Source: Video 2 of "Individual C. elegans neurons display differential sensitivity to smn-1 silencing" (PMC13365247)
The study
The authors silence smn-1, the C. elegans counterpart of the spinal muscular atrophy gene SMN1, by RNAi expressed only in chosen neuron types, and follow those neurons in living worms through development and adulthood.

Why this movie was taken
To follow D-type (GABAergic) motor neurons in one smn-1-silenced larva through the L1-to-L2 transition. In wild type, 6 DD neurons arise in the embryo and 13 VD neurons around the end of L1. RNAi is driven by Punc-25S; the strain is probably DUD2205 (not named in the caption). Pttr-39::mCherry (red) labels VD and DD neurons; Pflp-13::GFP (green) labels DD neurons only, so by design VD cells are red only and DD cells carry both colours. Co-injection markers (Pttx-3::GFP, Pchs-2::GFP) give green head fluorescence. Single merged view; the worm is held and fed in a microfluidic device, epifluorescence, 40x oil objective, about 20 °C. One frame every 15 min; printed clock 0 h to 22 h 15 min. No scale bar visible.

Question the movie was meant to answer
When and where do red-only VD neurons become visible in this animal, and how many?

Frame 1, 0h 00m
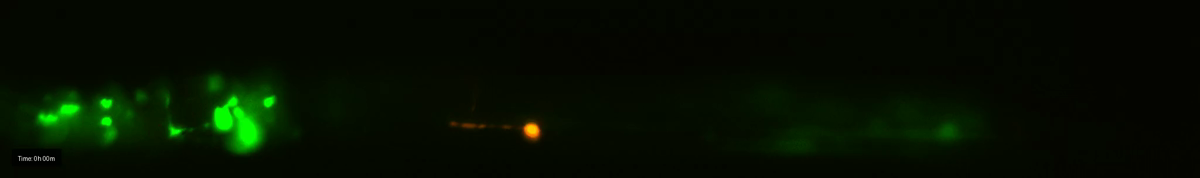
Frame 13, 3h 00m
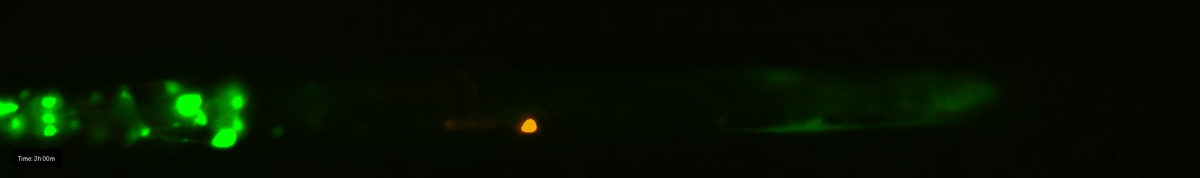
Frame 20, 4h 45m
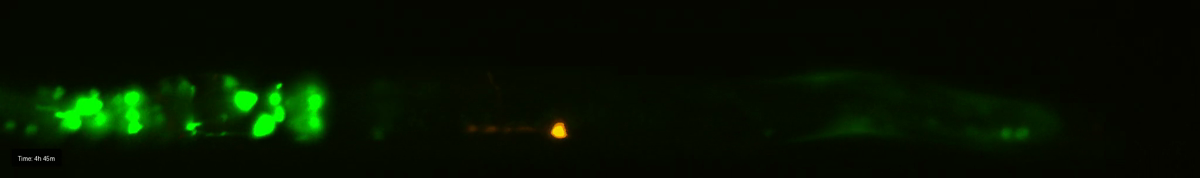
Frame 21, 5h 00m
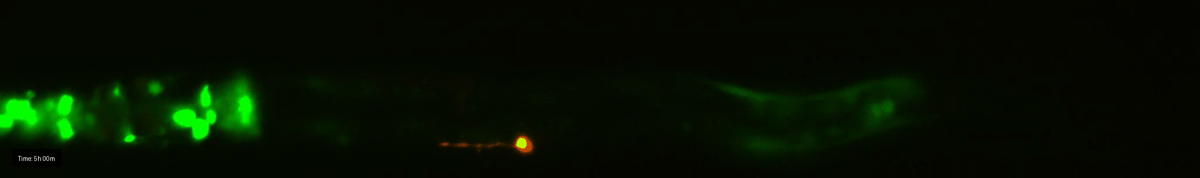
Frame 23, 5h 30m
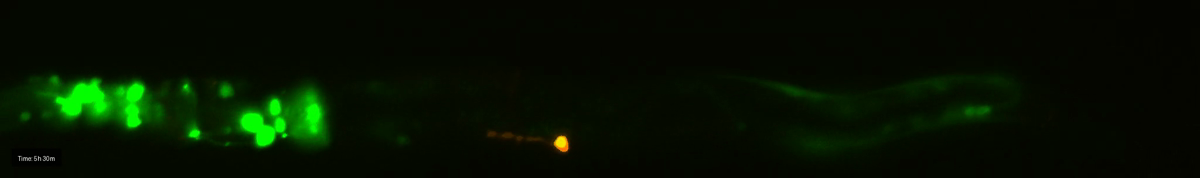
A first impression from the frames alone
One bright DD among silent or dim DDs, while later-born VDs all light up strongly. Seen: from 0h 00m one DD carries both reporters brightly. Two putative DDs show only faint GFP and never gain visible mCherry, although neighbouring VDs beside them become mCherry-bright after 7 to 15 h. Pttr-39::mCherry therefore works in this animal and at these positions, so general reporter failure or poor focus is an incomplete explanation. Inference: DDs that have experienced the knockdown since embryogenesis may have reduced reporter output or be sick, and the bright DD may be an escaper that lost or silenced the RNAi transgene. Mosaic arrays or co-silencing of the reporters are alternatives. The earlier notes propose weak DDs; the escaper idea and the VDs as internal controls are added here.

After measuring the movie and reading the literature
One bright motor neuron among faint, half-lit siblings
In one worm larva whose motor neurons are made to switch off a spinal-muscular-atrophy gene, one early-born neuron glows fully while at least two siblings keep only a faint trace of one of their two colours, a pattern the authors largely report already.

What cannot be tested comes first: no smn-1 level was measured in any cell, there is no control movie, and everything faint comes from one animal. Cause and mechanism are therefore inferred.

The picture itself is real. Of six expected DD neurons, one midbody cell shines in both colours. Two more show as compact green-only spots on the ventral cord before neighbouring VDs redden: one just behind the pharynx with about 10% of the bright cell's GFP, one beyond the gap with about 3%. A possible third, between the front spot and the bright cell, rises from background between about 2 h 45 min and 4 h 45 min, then merges with a VD. The last two DD positions are hidden by posterior glow.

The missing red is not a display trick. The bright cell's own process, at the same green level, is clearly red, whereas the faint spots are no redder than unrelated green tissue in the tail. Nor is it simply focus: the spots are compact, and the rear one stays green-only for about 18 hours, 12-20 pixels from a VD that becomes intensely red. Its final fade may be focus.

The paper makes the scene ordinary. By the spacing in Figure 1A the bright cell is probably DD3 and the faint ones DD1 and DD4. All six DDs are dual-coloured in 20 of 20 controls. Under RNAi, DD3 is visible in 95% of worms, DD1 in 40%, DD4 in 62%. Five of 40 worms have a single visible DD, and in four of those it is DD3; five green-only cells occur, at DD1, DD3 and DD4. The upper worm of Figure 1B is essentially this animal's pattern. Video 1 contains a green-only DD beside reddening VDs, though a bright one.

So the reader's inference splits. Reduced reporter output in DDs under knockdown: supported, with sickness unproven. A chance escaper: weakly supported, since the bright cell is the one that usually survives. VDs as internal controls: they show only that red reporter and optics work; VDs carry the same RNAi and four of 13 do not appear.

What remains is small. The published intensities are of visible DDs and show no change; two cells here appear far dimmer, though the scales cannot be matched. The authors and a reviewer already discuss that unseen need not mean absent. Raw L1 stacks of control and RNAi larvae could count such cells; Video 1 cannot, because its green is clipped to black.

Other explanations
1. DD3 as a chance escaper that lost or silenced the RNAi transgene (about 10%; untested). For: one DD with full reporters, process and commissure. Against: random escape does not predict DD3 visible in 95% and DD5 in 15% of worms, or DD3 in 4 of 5 single-DD worms. Unequal RNAi strength between cells, offered by the authors, is part of the best explanation, not excluded.

2. Reporter mosaicism or silencing unrelated to SMN (about 8%). Against: 20/20 controls; a reviewer calls the reporters integrated arrays. For: the same reviewer raised silencing; strain table S1 could not be read; no control RNAi strain is shown.

3. Focus, bleaching or scaling as the whole cause (about 3%). Against: compact spots; same-green positive control is red. For: C's final fade accompanies blur of its VD neighbour (R 233 to 115, frames 80-90).

4. Spots are not DDs (about 4% for A and C; about 30% for B). Against: ventral-cord line, persistence, present before red; C sits beside a VD as DD4 beside VD8 in Fig 1A. B lies under a diffuse green glow and merges with a VD.

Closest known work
Nearest, opened: PMC13365247 (the source). Same: one DD3 among VDs, GFP-only DDs, warning that unseen is not absent. Left as new: only the measurement that 2 secure (perhaps 3) DDs in Video 2 keep about 3-10% of the bright DD's GFP with no mCherry.

PMC6821342 (opened by keyword): cell-by-cell mosaic RNAi by neuronal dsRNA in rrf-1 mutant gut; same idea, other tissue, random by animal rather than neuron-specific.

PMC3820814 (opened by keyword): GABA-neuron feeding RNAi; notes sensitised backgrounds can increase transgene silencing in neurons; no DD-by-DD result seen.

PMC10978027 (abstract opening only): tissue-specific silencing of integrated transgenes in gut; precedent for rival 2.

Gallotta et al. 2016: not opened (not found); known only as described by the source: marker loss and neuronal death after smn-1 RNAi.

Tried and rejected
Rejected: focus as whole cause; display threshold hiding red, by the same-green process control; VD crosstalk for A and C, not for B after frame 32; normal GFP gradient (Fig 1E); repeated frames (all consecutive differences non-zero).

Corrected: a check 'C' values in frames 5-11 and its 'A' value at frame 17 had caught a posterior green streak and head glow; a check re-measured in guided windows. Its VD8 value at frame 40 picked the wrong VD and is not used.

Measurements against: A shows R up to 3.8, above local noise (SD about 0.5) though within the green-crosstalk range; B's integrated red was 197 at frame 24; A dims to G 20 by frame 24; C fades at the end. V1 gives no faint DD. Late A values are lost in head glow. A fading elongated green streak in V1 was not used.

